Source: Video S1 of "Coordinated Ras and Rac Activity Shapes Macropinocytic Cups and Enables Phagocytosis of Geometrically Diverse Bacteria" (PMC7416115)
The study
The authors study how the amoeba Dictyostelium discoideum forms the cup-shaped protrusions used to take up fluid (macropinocytosis) or particles (phagocytosis). They focus on RGBARG, a large protein with RCC1, RhoGEF, BAR and RasGAP domains, found in a search for BAR-domain proteins of unknown location.

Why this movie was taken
It is part of the first description of the protein in living cells. The cells are RGBARG knockout cells, grown in axenic (bacteria-free) liquid medium, expressing RGBARG fused to GFP. There is one panel and one colour: green shows where RGBARG-GFP is. There is no separate marker for membrane, actin or the fluid taken up. The printed clock runs from 0 to 135 s over 28 frames, which works out at about 5 s per frame. A white scale bar is drawn at the bottom right, but its length is not printed. The exact microscope and whether each frame is a single plane are not stated for this movie.

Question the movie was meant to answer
Where in the cell is RGBARG-GFP during macropinocytosis, and does its distribution change over time?

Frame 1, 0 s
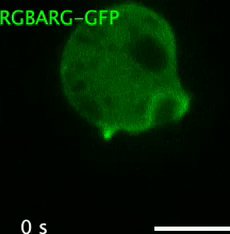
This Dictyostelium amoeba, adapted to feeding on liquid medium, drinks by macropinocytosis: actin pushes a ring of membrane outward around a non-protruding base, and the cup closes to trap a droplet of fluid. Other work shows that a patch of active Ras, active Rac and PIP3 marks the cup interior, while SCAR/WAVE forms a ring around the patch and drives actin assembly at the rim (PMC5154761). A cell must therefore keep protrusion at the edge separate from signalling inside. RGBARG has domains that could activate Rho-family GTPases such as Rac, switch off Ras and sense membrane shape, so where it sits on the cup is the key question. GFP-tagged protein in knockout cells reports that position, but not GTPase activity.

The cell already appears to be engaged in uptake. RGBARG-GFP fills the cytosol as a reserve pool and is enriched along one side of the surface, where it lines a deep, open pocket, probably a cup in section, and is strongest in its outer lip. It also concentrates at the tip of a short projection farther along the same side, possibly the edge of another forming cup. The large internal compartment excludes the protein and has no obvious coat; it could be an older macropinosome, but also a contractile vacuole or the nucleus.

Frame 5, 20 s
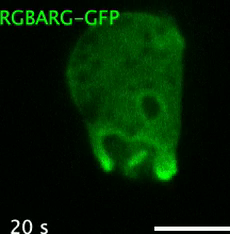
The cell appears to have sealed one gulp while shaping a larger cup from the same active region. Over the first 10 s the pocket deepens as its outer lip extends. By 15 s its walls have met below the lip, leaving a rounded vesicle, probably a new macropinosome, although an out-of-plane connection to the outside is possible. Other work describes such basal closures, which leave much of the cup on the surface (PMC7614961). RGBARG still coats the vesicle but has faded by 20 s, so the protein is probably released soon after closure as the membrane loses its cup identity.

The outer lip does not collapse: together with the earlier projection, now a long wall, it flanks a wide second cup. RGBARG thinly lines the base and is strongest at both tips, placing it where SCAR/WAVE-driven actin assembly is expected. The isolated bar between them is probably another part of the rim cut by the focal plane.

The large compartment swells, then disappears by 20 s, favouring a discharging contractile vacuole over a nucleus, unless it left focus.

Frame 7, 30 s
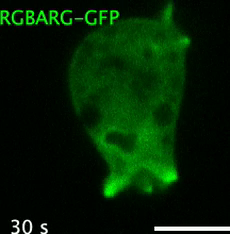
The cell appears to close its second gulp by pinching the cup walls together below the lips, as in the first. By 25 s the isolated bar has joined the far wall as an inward fold, supporting its reading as part of the cup rim, and only a narrow neck remains. By 30 s the neck is gone and an irregular, smaller compartment lies inside, probably a new macropinosome, though it could still open out of plane. RGBARG lines it, most clearly on the side away from the lips' cytoplasm.

The first vesicle has lost its RGBARG halo by 25 s, about 10 s after apparent closure, strengthening the case for rapid release.

RGBARG stays strongest at the lip tips, which splay apart around another shallow cup. The surviving rim probably keeps its protrusive machinery and is reused, as after basal closures in other work (PMC7614961), rather than built anew. At the opposite end, a spike and a short projection emerge with RGBARG enriched in both, and a fainter RGBARG patch lies between them, so they are probably the two lips of a small new cup.

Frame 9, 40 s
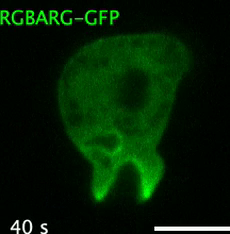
The amoeba commits to its third gulp at the original active end, while a rival cup opens at the opposite end and then passes from view. Both lips of the lower cup push outward unevenly, one leading by 35 s and the other catching up by 40 s, turning a shallow dip into a deep U. RGBARG lines the whole inner wall but peaks at the tips, as expected if it both senses cup membrane and promotes protrusion at the rim.

At the far end, the spike and projection have become two long lips joined by an RGBARG-lined base by 35 s. By 40 s only a smooth, RGBARG-poor lobe remains in the section. The whole view jumps sideways in this one step and focus may have changed with it, so the cup may have moved out of plane rather than collapsed; no new coated vesicle appears there.

The second compartment still has its RGBARG halo, now clearer on one side, so it may be open out of plane, or release may not follow a fixed 10 s. In other work, new macropinosomes can stay tethered to the surface for 10 s or more (PMC7614961). The central uncoated compartment looks larger at 40 s, but the same jump could explain this. It may be a refilling contractile vacuole or the nucleus, from which RGBARG-GFP is excluded in the study's two-colour movie.

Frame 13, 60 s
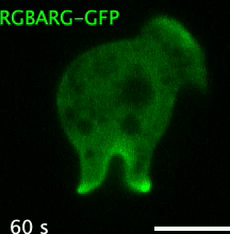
The third cup stalls as an open U for about 20 s instead of closing like the first two. Its depth barely changes, and its tips, still the strongest RGBARG sites, turn outward abruptly between 55 and 60 s while the walls below draw slightly closer. The first two cups also pinched shut below their lips, so this shape may precede closure, but the cup is still open. RGBARG thickens at the base around 55 s, through either recruitment or an obliquely cut wall.

The second compartment loses its clear lumen at 45 s, leaving patchy RGBARG, and by 50 s a flattened, uncoated compartment lies close by. If this is the same compartment, it has sealed and shed its coat about 15–20 s after apparent closure, somewhat later than the first.

The opposite end did not fall quiet. A blurred lobe builds up beyond the sharp cell edge through 50 s, is obvious at 55 s and comes into focus by 60 s with RGBARG along its leading edge. The protrusion therefore grew partly out of plane, and the earlier cup there may have been hidden rather than lost. The protein marks protruding membrane at this end too, possibly one wall of a cup.

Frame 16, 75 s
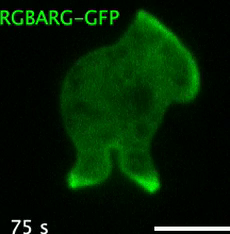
The third cup is narrowing toward closure. Its walls draw together steadily below the lips, roughly halving the gap and turning the U into a slit, while the RGBARG-rich tips spread farther apart. The first two cups also sealed below their lips, so the tips themselves are probably not what meets; fluid still has an open path out. In other work, SCAR/WAVE is not detected at the site of such a basal closure and stays at the lips, so membrane tension is thought to pull the neck shut rather than local actin pushing it (PMC7614961); neither is labelled here. RGBARG on the base sharpens from a broad band to a thin line by 70 s, favouring an obliquely cut wall over recruitment for the earlier thickening.

At the opposite end, the lobe flattens and widens. RGBARG first lines an uneven front, then by 75 s forms a continuous, gently convex band between two corners. This may be a cup patch whose corners are lips. The membrane is convex in this section, which suggests that RGBARG can be recruited without cup-shaped curvature there, perhaps through lipid or Ras signals, but the surface may be hollow out of plane. A simple pseudopod is less likely, because the study reports little RGBARG-GFP at the leading edge of migrating cells.

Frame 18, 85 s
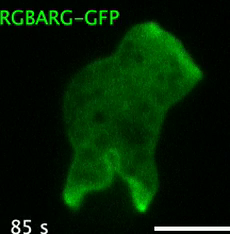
The third cup appears to close, and its rim is already building a fourth. The slit is still open at 80 s, but by 85 s its walls meet just above the mouth, leaving a small compartment with an RGBARG halo. Fusion cannot be told from tight wall contact, or from an opening out of plane; loss of the halo over the next 10–20 s, as in the first two gulps, would support sealing. The gulp is small because only the narrow bottom of the cup is cut off, while most of the RGBARG-lined wall stays on the surface.

RGBARG stays strongest at the lips, which swing from splayed to forward-pointing, one by 80 s and the other by 85 s, and now flank a wide new hollow. This third closure below a surviving rim strengthens the case for rim reuse, and fits other work in which basal closure leaves the signalling patch in place to yield further macropinosomes (PMC7614961).

At the opposite end, the convex patch flattens and one corner sharpens into an RGBARG-rich point, probably an early lip. The band then broadens, perhaps because the membrane tilts through the focal plane; no concave cup is visible there yet.

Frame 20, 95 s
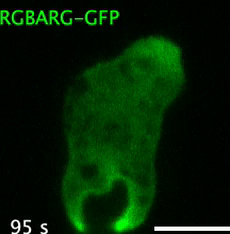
The fourth cup grows and begins to close at its mouth, taking a much larger gulp than the third. By 90 s both lips have lengthened forward into nearly parallel walls; by 95 s they curve inward, roughly halving the mouth and enclosing a wide hollow. RGBARG lines the interior and remains strongest at the tips. In other work SCAR/WAVE stays at the lips as they turn inward (PMC7614961), so RGBARG sits where actin assembly could extend and bend the rim. Earlier cups narrowed below splayed lips; both lip and basal closure are known in Dictyostelium, and this cell appears to use both. The tips have reached the edge of the view, but a gap remains.

The small third compartment loses its visible lumen by 90 s, leaving a diffuse RGBARG patch that fades by 95 s. No uncoated vesicle clearly replaces it, so it may have left focus or collapsed, and sealing remains unproven.

At the opposite end, the sharp corner rounds off and the RGBARG band becomes a broad haze as the lobe draws back. The haze is still bright, so the patch may be failing, tilting out of plane, or closing where this section does not cut it.

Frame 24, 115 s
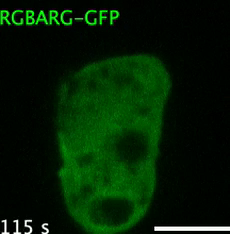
The amoeba seals its fourth and largest clear gulp, this time by bringing the lip tips themselves together. By 100 s they meet in one RGBARG-rich patch at the mouth, with a small fold pushed into the lumen. The fold briefly lengthens, then disappears by 110 s as the compartment rounds into a smooth oval, probably because the actin scaffold is coming apart, though actin is not labelled.

RGBARG leaves the closure site and the rest of the vesicle over the same period. The meeting point starts brightest and remains so through 110 s, then matches the weak remaining halo by 115 s. Release over about 15 s resembles the first two gulps and supports true sealing. Earlier closures below the lips left a rim to reuse; here no RGBARG-rich lips are seen after the tips meet, although the outermost pole touches the edge of the view. In other work lip closure likewise extinguishes the cup patch at that site (PMC7614961), so the cell may have to start afresh.

The opposite patch fades from 100 to 110 s while an uncoated compartment lies just behind it, so it may have failed or closed out of plane. New RGBARG appears along one flank, with a small bump by 115 s, possibly a new protrusion. The central compartment reappears; it could be a refilling contractile vacuole or the nucleus returning to focus.

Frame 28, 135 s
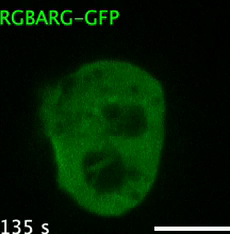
The cell has moved from drinking to handling its catch: with no clear cup left, RGBARG stays mostly in the cytosol. The fourth macropinosome sits uncoated at its pole until 125 s, so release appears lasting. Between 125 and 130 s the compartment, probably the same macropinosome, looks smaller and lies farther inside, with cytoplasm filling the pole. By 135 s thin cytoplasmic strips separate it from smaller compartments beside it. These may be vesicles packed together before fusion, as early macropinosomes are known to fuse with one another (PMC13143211), but a folded compartment or focal shift could look similar.

The spent pole pulls inward and the cell shortens and rounds, possibly through actomyosin contraction. The pole, fully in view by 130 s, carries no RGBARG-rich rim and no new cup has formed there, supporting a fresh start.

The flank bump is a small hooked projection by 120 s and is gone by 130 s, reabsorbed or out of focus, but the flank keeps a modest RGBARG band to the end, so such enrichment does not guarantee a cup. Farther along that flank, a faint, broad lobe spreads outward. A small RGBARG-rich spot inside the cell at 130 s is seen in one frame only and cannot be interpreted. The central compartment becomes angular, perhaps because a smaller one lies against it. It does not visibly discharge, so it could be a contractile vacuole or the nucleus.

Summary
Dictyostelium drinks by raising a ring of membrane around a fluid-filled hollow and sealing it. From other work, active Ras, active Rac and PIP3 mark the cup interior, while a surrounding ring of SCAR/WAVE drives actin at the rim (PMC5154761). RGBARG could link these through its RhoGEF and RasGAP domains. This cell worked mainly at one pole. It closed two cups below their lips (about 15 and 30 s), and the remaining lips flanked the next hollow each time. A third cup stalled as an open U, narrowed to a slit by 75 s and seemed to pinch shut at 85 s, though true sealing was unproven. The fourth, largest gulp closed tip to tip at about 100 s and lost its RGBARG coat by 115 s. No clear cup followed. By 135 s the cell had rounded, with RGBARG mostly cytosolic and uncoated compartments inside. At the opposite end, a cup was seen at 35 s and a broad patch from 60 to 100 s; both passed from view, and whether they failed or closed out of plane is not known.

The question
RGBARG-GFP moves between a cytosolic pool and the cup. It lines the cup interior and is strongest at the protruding lips (0, 30, 75 and 95 s), about three times the cytosolic signal in the third cup. It stays there while the cup is open, briefly coats the new macropinosome, then leaves about 10–20 s after apparent closure (by 25, 50 and 115 s); none of the compartments at 135 s is coated. The movie answers clearly that the distribution is cup-associated and changes over time. Alone it answers only partly how selective the rim enrichment is, because without a second marker, folded or tilted membrane could brighten the lips. The study's two-colour movie helps: RGBARG outweighs the PIP3 reporter at the lips, while the reverse holds at the cup base. The present movie shows one cell, and neither GTPase activity nor RGBARG's function.

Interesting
1. Rim reuse. Closure below the lips left an RGBARG-rich rim for the next cup; tip-to-tip closure left none, and no new cup formed there. This fits the basal and lip closures described with PIP3 reporters, where a run of basal closures generally ends with a lip closure that extinguishes the patch (PMC7614961). RGBARG appears to follow that patch's fate. Confidence: fairly high for reuse, moderate for the consequence, from one terminal closure. Test: volumetric imaging of many cells with RGBARG, SCAR/WAVE and PIP3 reporters, comparing the delay to the next cup.

2. Release around the whole vesicle. In the fourth gulp the closure site began brightest and stayed so for about 10 s while the whole coat faded, both nearing cytosolic level by 115 s. RGBARG may be lost as the vesicle loses its cup lipids and Ras activity, rather than being stripped first from the sealed rim. Confidence: moderate, from one event at 5 s intervals near the edge of the view. Test: faster imaging with PIP3, active-Ras and actin reporters, using a fluid dye to time sealing.

3. Enrichment without a visible cup. A front that was convex in section held RGBARG at 75 s, then faded, so concave curvature may not be required and recruitment may not ensure a cup. Confidence: moderate for recruitment, low for its curvature in 3D and its fate. Test: follow patches in 3D with PIP3 and Ras reporters, and add PI3K inhibition or BAR-domain mutants.

